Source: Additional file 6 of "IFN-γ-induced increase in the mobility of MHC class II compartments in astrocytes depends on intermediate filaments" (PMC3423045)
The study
The authors culture astrocytes from newborn wild-type mice and from mice lacking the intermediate filament proteins GFAP and vimentin, treat some with interferon-γ, and track vesicles in living cells to test whether intermediate filaments affect the traffic of compartments carrying MHC class II molecules.

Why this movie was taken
It is the wild-type, interferon-γ-treated (600 U/ml, 48 h) condition during stimulation with 1 mM ATP, used to raise cytosolic calcium. Cells were loaded with Alexa Fluor 546-dextran for 16 h and washed for 3 h, to label late endosomes/lysosomes; the dextran signal appears white on black. Single confocal view, 63x objective, one image every 2 s; vesicles were tracked for 30 s. Coloured circles and thin lines appear to be software overlays marking tracked vesicles and their paths; the colours and the red square at top left are not explained. No scale bar or clock is visible.

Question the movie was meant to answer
How do dextran-labelled vesicles in interferon-γ-treated wild-type astrocytes behave during ATP stimulation, in path length and net displacement?

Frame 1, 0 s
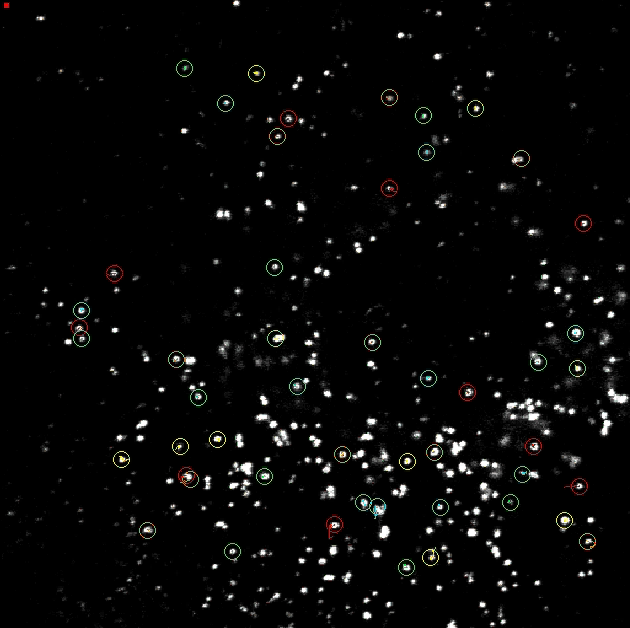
These wild-type astrocytes have endocytosed dextran and, after the 3 h chase, hold it mainly in late endosomes and lysosomes, which appear as several hundred separate bright puncta. Plasma membrane, nuclei and cytoskeleton are unlabelled, so cell borders can't be drawn. In astrocytes, kinesin and dynein carry such organelles along microtubules in directed runs, interrupted by pauses and confined jiggling. GFAP and vimentin filaments, intact here, may guide or hinder that traffic. Interferon-γ induces MHC class II, which passes through late endosomal compartments on its way to the surface, although dextran reports the compartment and not MHC II itself.

At 1 mM, ATP should activate P2Y and probably P2X7 receptors and raise cytosolic calcium, which in other astrocyte work slows these vesicles. The movie tests whether this happens with the filament network present; calcium itself is not imaged.

Vesicles are unevenly distributed now, crowded in some regions, possibly perinuclear, and sparse elsewhere. Larger bright patches could be clustered or enlarged lysosomes, and dim blurred ones probably lie out of focus. Path lines already accompany the circled vesicles, so they probably show whole tracks: most are barely longer than a vesicle and only a few extend outward, hinting at mostly confined movement. One frame cannot confirm that.

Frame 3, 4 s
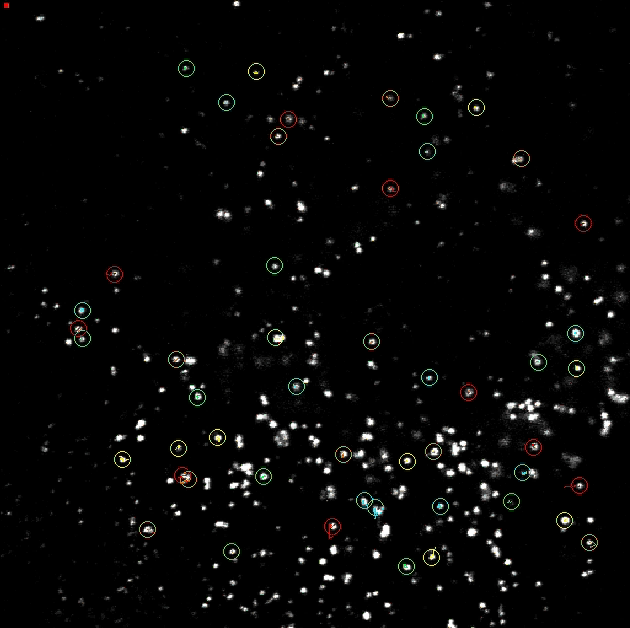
Most late endosomes and lysosomes stay nearly in place over these 4 s, shifting by a fraction of their own diameter, while clusters keep their arrangement. Such small jitter fits organelles that are tethered, paused on microtubules or caged by surrounding cytoplasm and filaments; the movie can't separate these. Many vesicles in this same field are just as confined in the companion recording made without ATP, so confinement alone can't be credited to calcium.

A few vesicles progress further. One in the crowded region advances over both intervals toward the bend of its drawn path, and one of a close pair edges away from its neighbour, mainly by 2 s. Beside the small outlying group, an uncircled vesicle moves about two thirds of its diameter away from it. These are probably slow or intermittent motor-driven steps. The first moves toward path already drawn, supporting the earlier reading that the lines show whole tracks.

Several vesicles, including two tracked ones, dim without moving sideways. Because many weaken gradually together, a small focus change or bleaching is likelier than exocytosis, and no spreading dextran cloud marks release.

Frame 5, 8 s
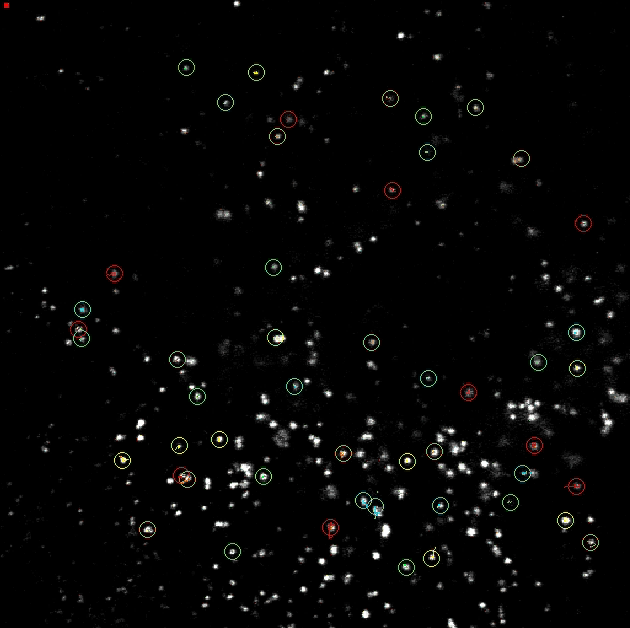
Most dextran-filled late endosomes and lysosomes remain confined, jittering by less than their own diameter while clusters keep their arrangement, so the low-mobility state persists through 8 s.

The few that progress do so in short bursts. The vesicle nearing the bend of its path in the crowded region moves about half its diameter in the first 2 s, then nearly halts. Another, at the edge of that region, barely moves at first, then shifts along its straight path. Because one stops while the other starts, whole-cell drift cannot explain both. Kinesin or dynein engaging intermittently on microtubules probably does, with pauses from motor detachment, opposing motors or obstruction. Such uneven steps lengthen the path, but give large net displacement only if they keep one direction.

Dimming continues, mostly between 6 and 8 s. It affects crowded and sparse regions alike, is strongest among vesicles that already looked hazy, and is weakest along one flank of the crowd, while one bright pair in the sparse region blurs in place. Blurring without loss of position favours focus change over secretion, although bleaching may contribute.

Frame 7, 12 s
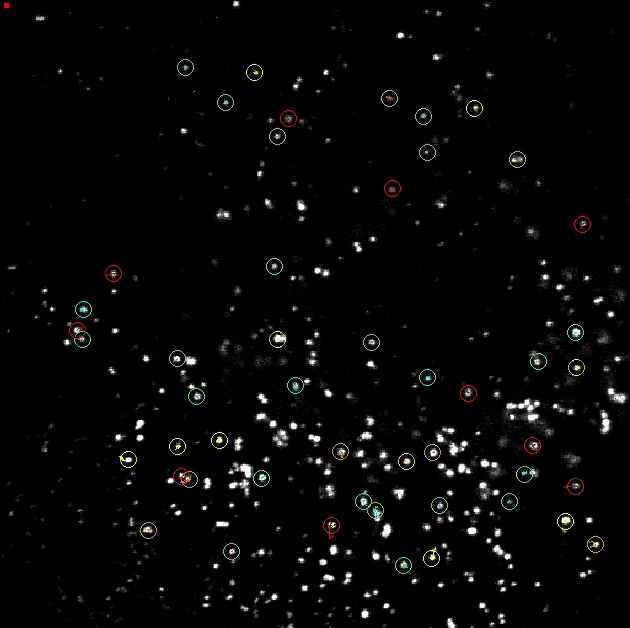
Most late endosomes and lysosomes remain confined, but the mobile minority has partly changed: the vesicle on the straight path at the edge of the crowded region now nearly stalls, while others advance. At the side margins of the crowded region, two vesicles each travel roughly one vesicle diameter, advancing in both 2 s intervals. In the sparse region, another stays put until 10 s, then shifts the opposite way. Opposing directions and staggered starts rule out drift as the sole cause and fit individual motor engagement on microtubules, although the tracks are unlabelled. The cells therefore show no synchronized stop or start that would mark a calcium response; one might already have occurred, since stimulation timing is unknown.

Many vesicles brighten and sharpen together between 10 and 12 s without changing arrangement. That recovery strengthens the focus explanation for the earlier dimming and argues against bleaching or dextran release as its main cause, because neither would reverse this way.

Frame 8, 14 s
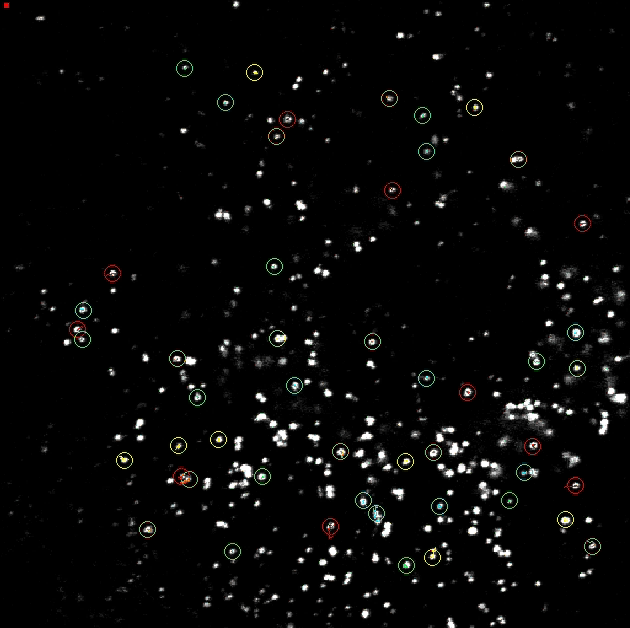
Most late endosomes and lysosomes stay confined, but the two marginal vesicles that had just run about a diameter both turn back, each by roughly half a diameter. The one that had moved outward swings back toward the crowd, and the one that had moved inward retreats outward. These reversals add path length while cancelling part of the displacement just gained. They could reflect a switch between kinesin and dynein, or elastic recoil after a motor lets go; a single 2 s step cannot separate these, and some of it could be passive jitter. Within the crowd, one vesicle steps sideways and a member of a close tracked pair moves away from its neighbour. Most vesicles hold their positions meanwhile, so whole-cell drift does not explain these steps. Again, no common slowing appears.

Several hazy patches sharpen in place, one resolving into a cluster, while some puncta elsewhere fade. This supports the out-of-focus reading: these are probably lysosomes at different depths, not newly formed or fused ones.

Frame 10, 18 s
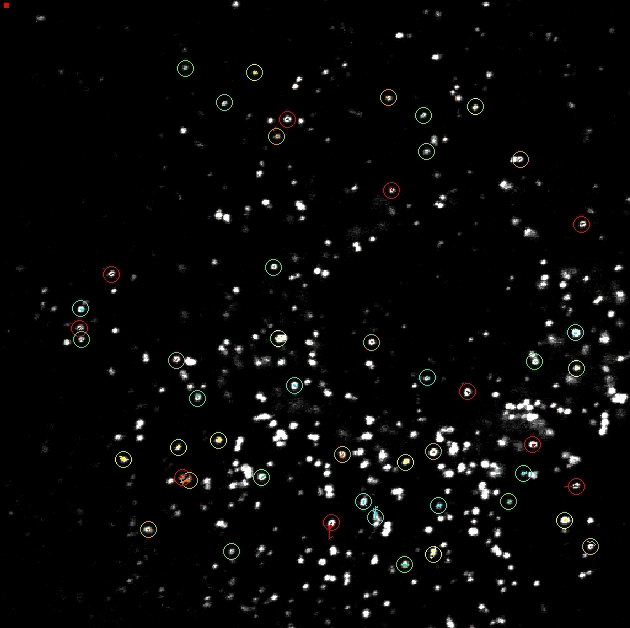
Most dextran-filled late endosomes and lysosomes stay confined, while individual ones still move, so transport is sparse but not abolished. The clearest run is by an uncircled vesicle in the crowded region, which travels just over its own diameter in one direction, advancing in both intervals. Nearby, two tracked vesicles move in opposite directions along their drawn paths, each by roughly half a diameter, mostly between 16 and 18 s. In the small outlying group, two neighbours also shift in opposing directions. Such divergence over short distances rules out shared drift or cell contraction as the sole cause and fits separate engagement of kinesin or dynein, probably on microtubules of mixed orientation. Near-matching timing in one pair is too little to suggest a calcium-driven restart.

The marginal vesicle that had turned back toward the crowd slips about a third of a diameter further by 16 s, then stops. Paused or tethered neighbours contribute mainly jitter, which adds path length but little net displacement. Whether calcium or intermediate filaments impose this restraint cannot be judged from this movie alone.

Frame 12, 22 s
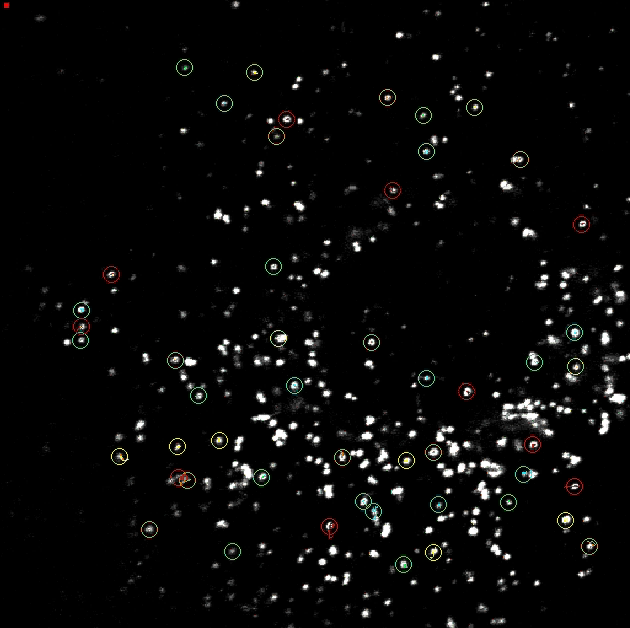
Most late endosomes and lysosomes stay confined, but the mobile minority now separates path length from net displacement. In the lower crowded region, one tracked point jumps more than a diameter toward a close neighbour between 18 and 20 s, then slips back by roughly a third. A second vesicle overlaps this one, and their combined fluorescence shifts by only about half a diameter, so part of the jump is probably the tracker re-centring, not transport. Nearby, another vesicle retreats along its drawn path in both intervals by just over half a diameter, undoing an advance made by 18 s. A brief tug between kinesin and dynein, or recoil after motor detachment, could cause such reversals.

At the outer margin, a vesicle shifts away from the crowd, mainly by 20 s. An uncircled vesicle that had paused beside the outlying group moves about one diameter toward it over both intervals, while two neighbours there draw slightly closer. These separate directions and timings again favour individual transport, probably on microtubules, over drift. No population-wide slowing marks a calcium response. Some marginal vesicles dim in place, consistent with the focus changes seen earlier.

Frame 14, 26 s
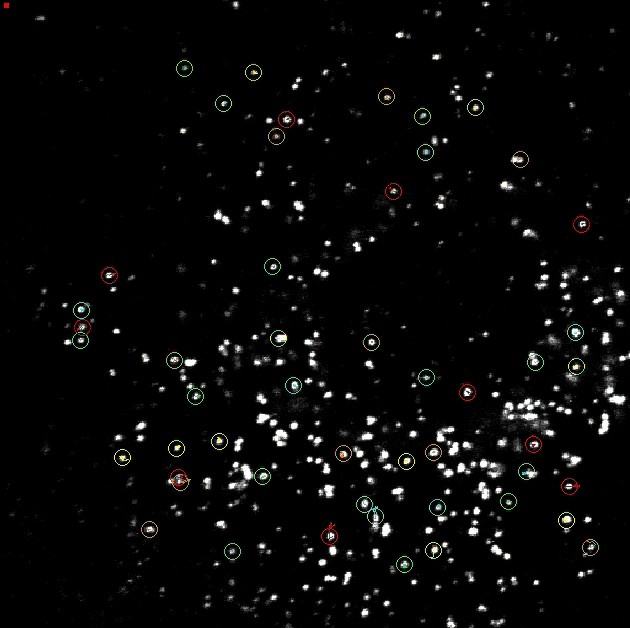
A few late endosomes and lysosomes now sustain runs across both intervals, while most stay confined. In the lower crowded region, one vesicle travels about one and a half of its own diameters in a nearly straight line over 4 s, so nearly all its path becomes net displacement. Well apart from other vesicles at the crowd's margin, another advances inward by most of a diameter, also in two steps of the same direction. Such persistence favours processive kinesin or dynein transport over jitter, although motor type and microtubule polarity remain unknown. The first vesicle's drawn path lay ahead at 22 s and trails behind at 26 s, direct support for the lines being whole tracks.

At the edge of the crowd, another vesicle shifts about one diameter in two steps until it overlaps its neighbour. That could be docking, fusion or passing at another depth; both are dim and poorly focused here, so their positions are uncertain, and overlap alone cannot show content mixing. ATP therefore has not stopped directed transport in these cells, but any slowing relative to the unstimulated state cannot be judged from this interval.

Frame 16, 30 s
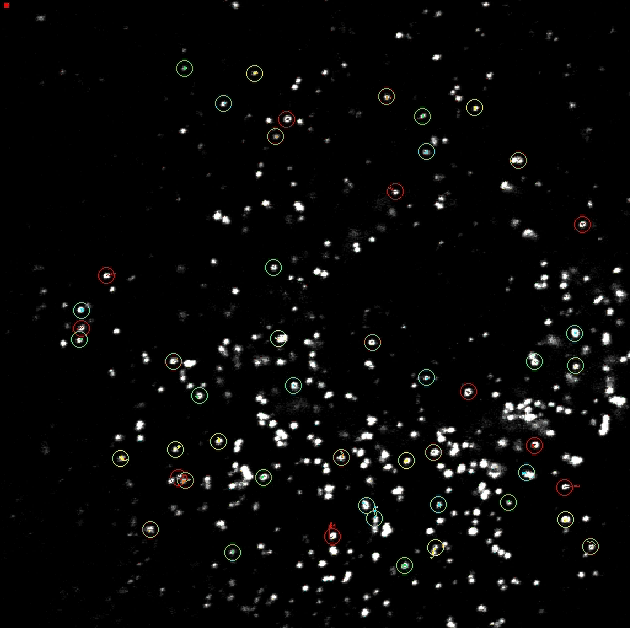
As the 30 s tracking window closes, most late endosomes and lysosomes have stayed confined while a minority still makes short, unsynchronized runs. At the margin of the crowded region, one tracked vesicle continues inward by most of its diameter, mainly by 28 s, and trails a nearly straight line about two diameters long. In the lower crowd, the vesicle that had run straight slows by 28 s, then swings sideways and partly back, so its run ends and its path grows without matching displacement.

At the crowd's edge, the vesicle that had come to overlap its neighbour stays put until 28 s, then separates again. Although both are dim, this argues against fusion and favours brief contact or passing at another depth. These different timings fit motors engaging separately on each organelle, probably along microtubules. Persistent transport under ATP argues against complete arrest. It does not exclude slowing: in the companion movie of this same field without ATP, vesicles travel farther, so a partial reduction is likely. Whether calcium causes it, or intermediate filaments matter, cannot be read from this movie.

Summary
These wild-type, interferon-γ-treated astrocytes hold endocytosed dextran in several hundred late endosomes and lysosomes. Known kinesin and dynein transport along microtubules, interrupted by pauses and confinement, can explain their behaviour, although neither motors, microtubules nor GFAP/vimentin filaments are visible. From 0 to 30 s most vesicles jitter within about their own diameter. A minority makes brief runs at different times and in different directions: two within or beside the crowded region at 4–8 s, and two at its margins at 8–12 s that both turn back by 14 s. An uncircled vesicle runs over a diameter at 14–18 s, another vesicle runs nearly straight at 22–26 s and then turns, and a marginal vesicle moves steadily inward from 22 to 30 s. Such uneven timing fits separate motor engagement on each organelle. Brightness changes mostly reflect focus, since fading at 8 s has largely reversed by 14 s. No dextran release is recognizable: the clearest sudden losses of bright puncta are vesicles moving away. Calcium and MHC class II are not imaged, so their roles remain inferred.

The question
Yes for movement, in vesicle diameters. During ATP stimulation the 50 tracked vesicles have a median path of about 2.7 diameters over 30 s, partly localization jitter, but a median net displacement of only about 0.4 diameter. Eight of 50 end more than one diameter from their start and three more than two. Even the straightest long tracks turn only about 60% of their path into displacement. An uncircled vesicle beside the outlying group shows the contrast clearly: it moves out over 1.5 diameters by 10 s, pauses, and has returned close to its start by 30 s.

Additional file 2 shows this same field without ATP, apparently beforehand. There the median path is about 3.2 diameters, the median displacement about 0.7, and 20 of 50 vesicles end beyond one diameter. Following all traceable vesicles, circled or not, gives the same direction (17% beyond one diameter without ATP, 9% with it). ATP is therefore accompanied by a partial loss of mobility, mainly of longer runs, as other work reports for wild-type astrocyte endosomes/lysosomes but not for filament-deficient ones (PMC3709730). In the matching interferon-γ-treated filament-deficient field (files 4 and 8), typical displacement is small and hardly changes, although long runs become rarer there too. One field per condition, the unknown ATP time and the focus changes leave the role of calcium and filaments unproven. Without a scale bar, micrometre values cannot be given.

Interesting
1. Several of the most displaced vesicles gain half or more of their displacement after 22 s, including the inward-moving marginal one and one in the lower crowd. The average step of all tracked vesicles rises by less than 10%, so a general recovery after a calcium rise is unlikely; chance is simpler. Simultaneous calcium imaging with longer tracking and a recorded ATP time would test it.

2. By 22 s, hazy vesicles in the central and right-hand crowd sharpen while many in the lower left fade. The opposite changes are clear (roughly 40–50% brighter against a third dimmer than at 0 s); their cause is not. Uneven cell-height change after ATP could tilt vesicles through the focal plane, but stage tilt could too. Fast z-stacks with a membrane dye and fixed beads would separate these.

3. Some vesicles reverse direction, as do both marginal ones at 12–14 s and the uncircled one beside the outlying group, while close neighbours stay put. Confidence in independent movement is good; it suggests motor engagement or tethering differs between adjacent organelles, and reversals may explain why paths exceed displacements. Co-imaging microtubules, vimentin and Rab7 or LAMP1, with brief nocodazole treatment, would test this.

